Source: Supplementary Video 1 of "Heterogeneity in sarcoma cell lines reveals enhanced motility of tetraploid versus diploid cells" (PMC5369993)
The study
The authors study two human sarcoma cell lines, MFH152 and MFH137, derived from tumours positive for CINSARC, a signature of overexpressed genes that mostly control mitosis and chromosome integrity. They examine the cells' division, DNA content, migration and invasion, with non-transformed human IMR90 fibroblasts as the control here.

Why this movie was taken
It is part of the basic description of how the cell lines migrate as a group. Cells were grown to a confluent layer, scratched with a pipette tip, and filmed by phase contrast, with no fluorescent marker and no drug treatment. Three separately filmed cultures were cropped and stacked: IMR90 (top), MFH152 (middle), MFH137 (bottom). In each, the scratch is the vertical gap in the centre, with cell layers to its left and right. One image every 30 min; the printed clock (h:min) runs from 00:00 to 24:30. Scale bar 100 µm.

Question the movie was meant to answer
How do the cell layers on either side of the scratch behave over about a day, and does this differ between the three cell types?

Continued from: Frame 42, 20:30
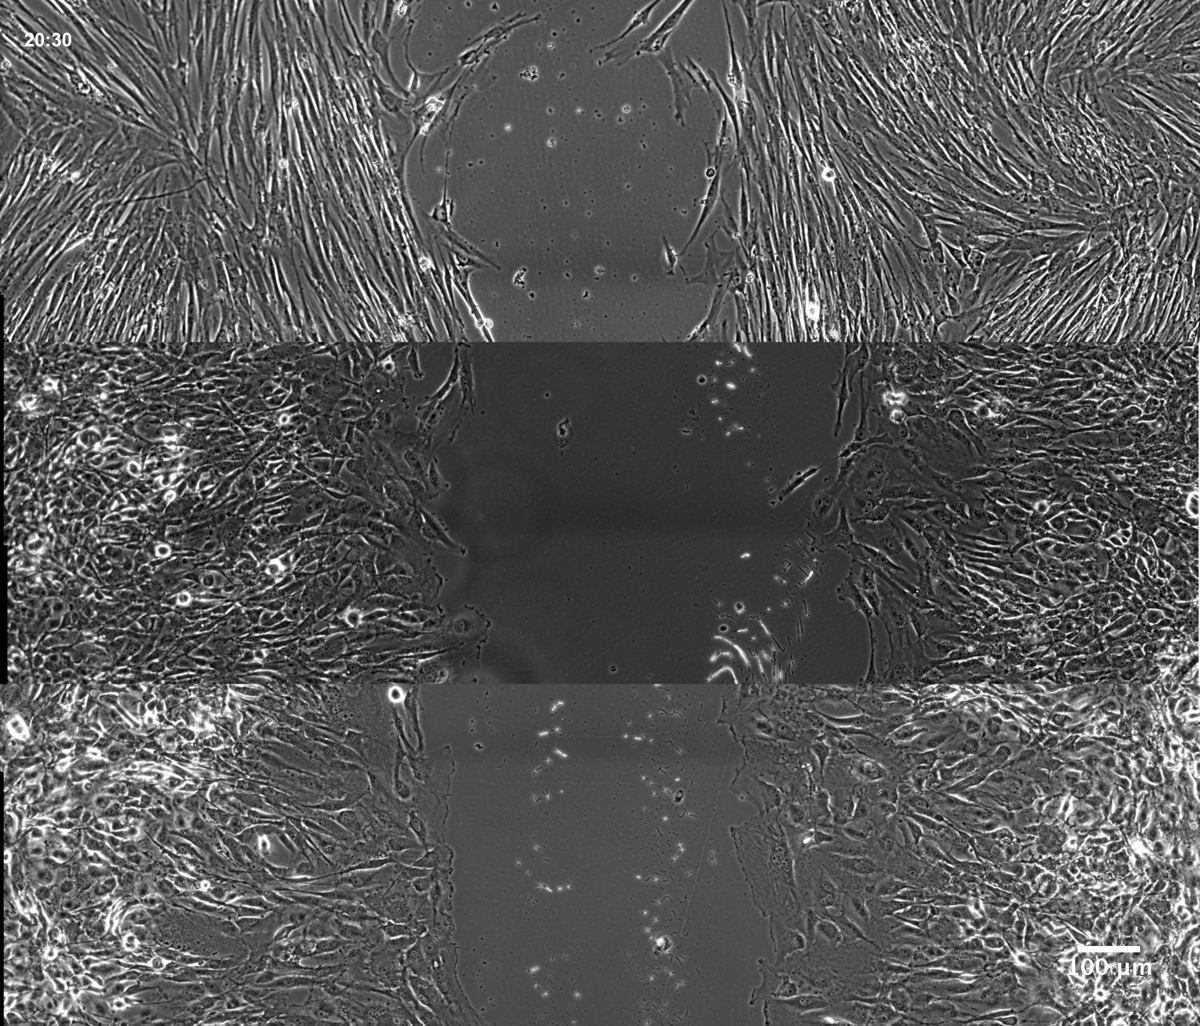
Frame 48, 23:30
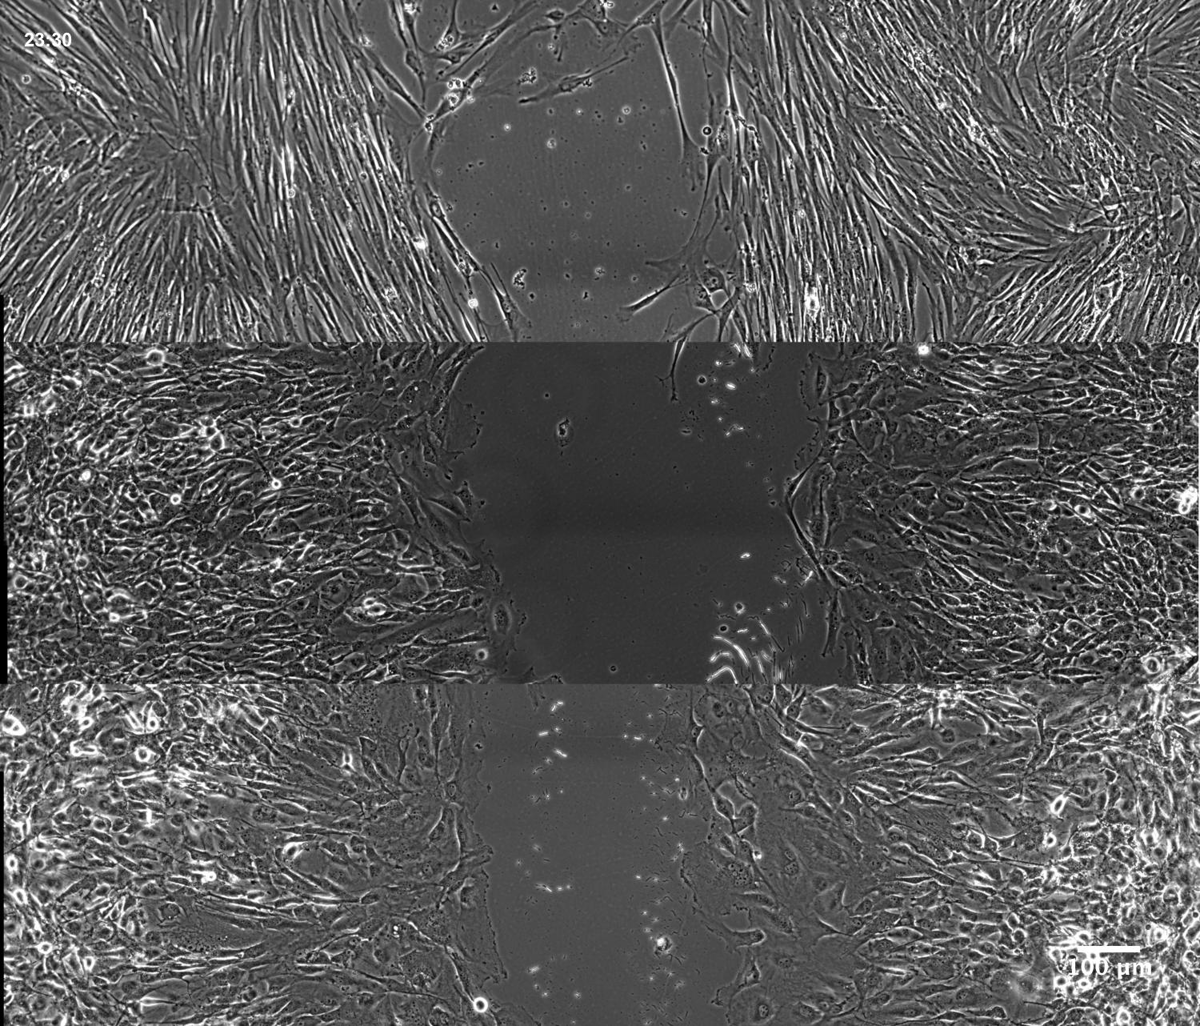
MFH137 still gains most ground and has slowed only slightly on the left: about 50-75 µm there and 60-95 µm on the right, where large, flat cells widen the lamellar zone ahead of the elongated followers. A rounded cell at its left margin gives way to elongated, attached cells within about an hour, consistent with division during advance.

MFH152 slows somewhat, to about 40-65 µm per side. Its right sheet absorbs the gap cluster with the two daughters, and front cells increasingly lie along the margin rather than into the gap, perhaps trading outward traction for tension along the edge. One elongated MFH152 cell enters mid-gap from outside the crop, so a cell can move without visible neighbours. Behind a large, flat cell at the left front, another stays rounded or blebbing for about two and a half hours, from 20:30 to 23:00, and is two apposed bodies by 23:30. A slow division fits best, though damage cannot be excluded.

IMR90 cells increasingly enter singly, advancing up to about 150 µm, while the aligned sheets behind scarcely move. One leaves the right margin and lies unattached near mid-gap by 23:00. At one end of the field, loose single cells from both sides touch or nearly touch across the gap. Individual motility therefore is not absent; collective entry is what lags.

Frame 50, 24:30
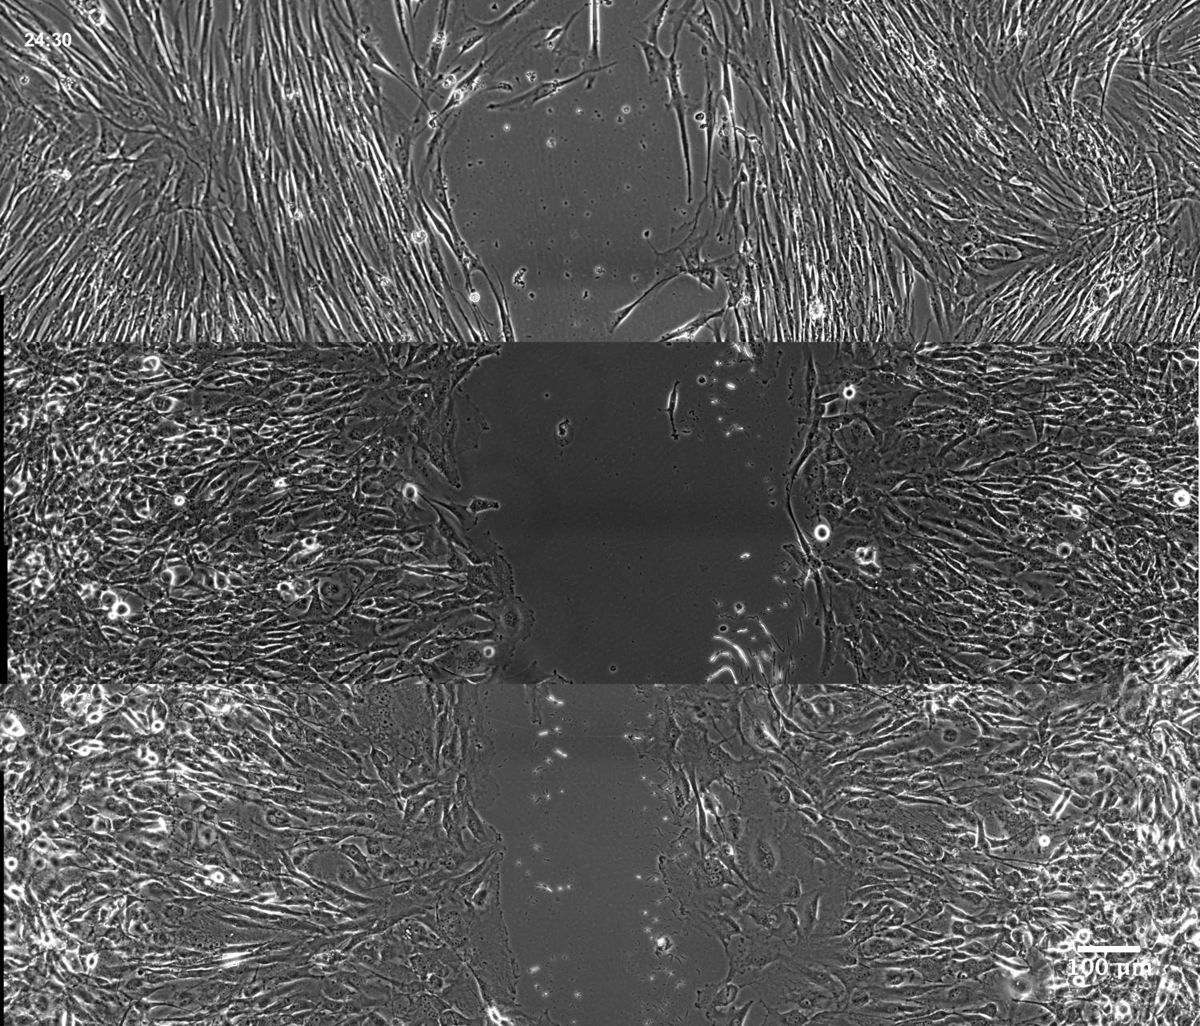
The sheets end the day with different behaviour at their free edges. MFH137 continues a broad lamellar advance, about 20-30 µm on the left and up to 40 µm on the right, leaving a gap of roughly 0.3 mm, from 1.4-1.5 mm. At its left margin a cell that has been round since about 23:00 becomes an elongated doublet by 24:30, consistent with division at the moving edge. MFH152 leaves about 0.5 mm. Its left front gains 20-50 µm, with a new leader tethered to the sheet. Its right front stalls at its most advanced part and gains little elsewhere; cells lying along the margin probably carry tension there.

Just behind that right margin, two MFH152 cells round by 24:00; one stays round and the other becomes lobed, consistent with mitosis. The blebbing cell has flattened, arguing against lethal damage. A very large, flat cell nearby has a big nucleus; polyploidy is possible, but DNA is not measured.

The lone elongated MFH152 cell moves about 60 µm along the gap, not across it, so neighbours may supply direction rather than motility itself.

IMR90 cells still enter singly from aligned, nearly stationary sheets. Crawling explains most sarcoma advance, though division's contribution was never tested.

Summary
Each sheet responds to a free edge, but its internal organization shapes how it uses the space. Both sarcoma sheets first re-spread (00:00-03:30), MFH152 sealing holes within its layer and MFH137 sending out broad lamellae ahead of a folded ridge. Bodies then followed the edge, measurably in both lines between 03:30 and 07:00 and deeper into the sheets afterwards, probably pulled by myosin contraction and cell-cell traction. MFH137 kept a broad lamellar front at about 25-30 µm/h until 17:30, then slowed toward 20. MFH152 sped up from about 14 µm/h to 20 after 07:00, advanced through changing leader-like cells, peaked near 25 µm/h at 14:00-17:30 and slowed until its right front stalled. By 24:30 each MFH137 edge had advanced about 0.6 mm and each MFH152 edge about 0.45 mm, averaging roughly 24 and 18 µm/h. Cells of both sarcoma lines appear to divide at the front, but crawling and spreading better explain edge-wide movement. IMR90 fibroblasts stayed packed along the wound. Their sheets barely advanced, while single cells turned and entered, mainly after 14:00.

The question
The movie partly answers it. In these fields the behaviour clearly differs: both sarcoma sheets advance collectively, MFH137 fastest, whereas IMR90 sheets nearly stay put and release individual cells. Comparing 00:00, 14:00 and 24:30 shows this best; 07:00 shows MFH137's early lead. Gaps shrink from about 1.4-1.5 mm to 0.5 mm in MFH152 and 0.3 mm in MFH137, and no gap closes throughout, although loose IMR90 cells nearly bridge their narrower gap at one end by 23:30. The cause is not settled, nor is whether the difference is general. There is one field per line, the IMR90 gap began much narrower, and fibroblast alignment along this scratch may have slowed entry. Crawling, spreading and proliferation were not separated, and neither transformation nor CINSARC genes were tested.

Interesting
Sarcoma cells acquire alignment toward the gap. Cells 200-300 µm behind the fronts have no preferred direction at 07:00, clearly point toward the gap by 14:00 and largely stay so, while many front-row cells come to lie along the margin and IMR90 cells remain parallel to the wound. In other tumour and epithelial sheets, stretching and directed movement spread backward from a wound edge (PMC4109844). Traction may do this here, whereas pre-existing order restrains fibroblasts. The pattern is clear, the cause uncertain. Traction microscopy, and IMR90 scratched along or across patterned alignment, would test this.

Rounded cells behave differently in the two sarcoma lines. In MFH152 about 6-8 are visible at any time with no clear rise, most lasting an hour or less, as ordinary mitosis would. In MFH137 they rise from one or two before 14:00 to about ten after 21:00, more than the growing sheet area explains, and several stay round for hours. This could be prolonged mitosis, cells squeezed upward in dense regions, or death. I am moderately sure of the MFH137 rise, less of its meaning. H2B-GFP with a death dye, alongside unscratched controls, would distinguish these.

Very large, flat cells occur in both sarcoma sheets; one leads the right MFH137 front from about 12:30 to the end. They could be polyploid, senescent or simply spread; confidence is low. Lineage tracking followed by DNA and senescence staining would tell.

